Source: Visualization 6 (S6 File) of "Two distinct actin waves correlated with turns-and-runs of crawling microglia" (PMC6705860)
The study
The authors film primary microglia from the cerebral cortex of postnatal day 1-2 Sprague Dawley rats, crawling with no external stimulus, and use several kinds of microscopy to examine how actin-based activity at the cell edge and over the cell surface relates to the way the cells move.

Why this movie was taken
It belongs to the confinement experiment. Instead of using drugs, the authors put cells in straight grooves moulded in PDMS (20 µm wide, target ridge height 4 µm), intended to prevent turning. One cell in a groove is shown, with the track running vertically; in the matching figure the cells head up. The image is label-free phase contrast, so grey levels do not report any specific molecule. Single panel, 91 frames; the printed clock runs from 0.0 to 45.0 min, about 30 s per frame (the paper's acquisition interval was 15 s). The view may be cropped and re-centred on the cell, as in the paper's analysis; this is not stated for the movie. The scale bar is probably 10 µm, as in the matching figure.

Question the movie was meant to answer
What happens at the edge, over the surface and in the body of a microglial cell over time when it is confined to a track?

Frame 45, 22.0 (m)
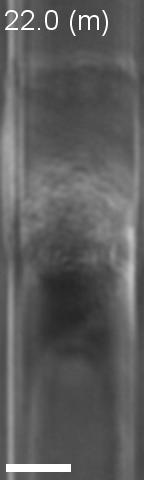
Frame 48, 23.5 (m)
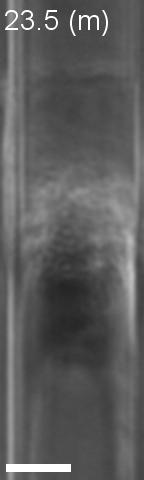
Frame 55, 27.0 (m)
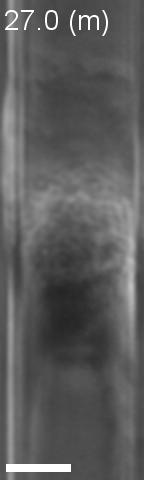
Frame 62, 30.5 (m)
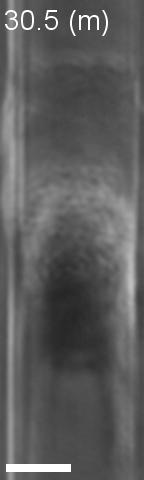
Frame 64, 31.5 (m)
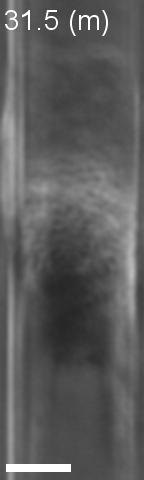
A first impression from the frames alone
Edge activity may swing from wall to wall, as a sideways wave reflected or stopped by the walls. Seen: edge folds are stacked near one wall at 21.5 min, and the front is highest toward the other side at 22.0. Folds are strongest by one wall at 34.5, by the other at 35.5 according to the notes, then span the track at 36.0. At 42.0 one side leads, and by 43.5 the front is nearly level. The notes report repeated levelling but do not test sideways travel. Established: lateral protrusion waves along the edge occur in several migrating cell types. Inference: confinement may not abolish the edge activity that steers free cells but trap it between two walls, so that excursions cancel over a minute or two. Independent local pulses would look the same at this sampling.

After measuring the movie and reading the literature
Brief one-sided edge folds, no wall-to-wall swing
In one microglial cell crawling along a groove, edge folds are sometimes stronger near one wall, but across 91 frames we found no rhythmic wall-to-wall swing of about a micrometre or more, in line with the source paper's own report of no back-and-forth travel; faster or smaller waves could not be tested.

Two tests the claim needs could not be run: filming the front faster than every 30 s, and repeating it in a second confined cell. What follows concerns one cell.

A freely crawling microglial cell ruffles harder on one side of its front before turning that way. The first reader asked whether, in a groove that prevents turning, this bias survives as activity swinging from wall to wall. One-sided folds are real: they occur in 3 of 3 named stretches, for example at the left wall at 21.5 min and toward the right at 42.0 min. But in 0 of 3 stretches does the front itself lead by 5 px on the left and then on the right in all three edge tracers; at 34.0 min the right side already led before the left-hand folds appeared.

Across 91 frames no swing appears. Left and right correlate positively in the raw traces (0.42, 0.38, 0.23) and weakly or not at all after slow drift is removed (0.18, 0.08, 0.00), never significantly negatively. Tilt has no minute-scale period, and a Fourier test finds no sideways travel. Synthetic 2 min swings of 1.2 um are always found, of 0.8 um in 82% of runs, of 0.5 um in only 22%.

Several measurements do not fit a picture of purely independent ruffles. Tilt memory exceeds chance at 30 s in 2 of 3 tracers and in one is still above it at 1.5 min. Detrended halves correlate at p = 0.015 in one tracer. The outermost left edge leads the outermost right by 1.5 min in 2 of 3 tracers (p = 0.01, 0.03), without a diagonal between. In a free cell filmed every 0.2 s, a ruffle patch seems to shift along the edge within about 20 s, in a map I did not quantify. Fast travel therefore remains open.

The simplest account is local ruffles that come and go between frames, over slow whole-front motion. The cause is inferred: the paper gives a 6.45 s ruffle period, measured in other cells.

The source paper already asks the question. Fig 5E-F compares left, middle and right edge positions, and the text reports no back-and-forth travel and 'no swinging activity'. I agree on the swing. What is left is minor: single frames can be one-sided, and shared front motion is weak and may include whole-cell motion or re-centring (front-body step r = 0.33). Work on other lamellipodia also warns that apparent edge oscillations can mislead. The finding is ordinary.

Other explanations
1) Swing or reflected wave of about 1.2 um or more, period 2-4 min: contradicted by tests with positive controls. 0.03.
2) Smaller (below about 0.8 um) or intermittent sideways transfer: not excluded; the 1.5 min outer-bin lag in 2 of 3 tracers is weak support. 0.07.
3) Fast lateral travel along the front, within seconds to about 30 s, aliased here: not testable. For: in the angle-time map of Visualization 2 the left patch moves from about -60 to about -25 degrees over about 20 s, read by eye from an unquantified plot in which cell advance is not removed. Against: the paper's Table 1 lists peripheral ruffles as 'no propagation'. 0.13.
4) Whole-front synchrony, the paper's reading: partly true and compatible with the best explanation. Raw zero-lag correlation is positive in 3 of 3 tracers, but weak after detrending. Front and body steps share movement (r = 0.33; rear-edge steps r = 0.25, levels r = -0.31), so whole-cell motion or re-centring may contribute; not separated.
5) Contrast, tracing or crop artefact making the one-sided frames: walls stay put and folds are visible directly, but the front is faint in many frames. 0.05.

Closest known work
Nearest: PMC6705860 (source, opened): same experiment; tests edge motion at three positions and reports no back-and-forth travel. Left as new: only that single frames can be one-sided, and that the shared motion is weak after detrending.
PMC9033267 (opened): HL-60 and keratocyte edges fluctuate and relax; apparent oscillations in kymographs are shown to be misleading by autocorrelation. Same caution, far faster sampling, no side walls.
PMC3305346 (opened): Dictyostelium protrusions travel along the boundary on roughly alternating sides; its introduction cites neutrophil waves being extinguished at obstacles and notes that waves may not be observed in cells confined between boundaries. Related idea, different cell, no groove.
PMC7380942 (abstract only): Rac1/Rho oscillations at the front; the abstract names no left-right swing.

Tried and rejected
Body registration first locked on to the scale bar and a rerun failed with a script error; redone in a check. Mean-removed half-against-half correlation was avoided because it forces anticorrelation. Counts of detrended tilt sign changes (42, 30, 35 of 90) were not used: random tilt and a 2 min swing both predict about 45. The 1.5 min outer-bin lag was not accepted: absent in the third tracer, at neighbouring bins and as a diagonal. A slow gain of the right side after about frame 58 is one trend. The polar trace of Visualization 4 jumps to debris and the tail, and the Visualization 2 map was not quantified; both are only indicative.

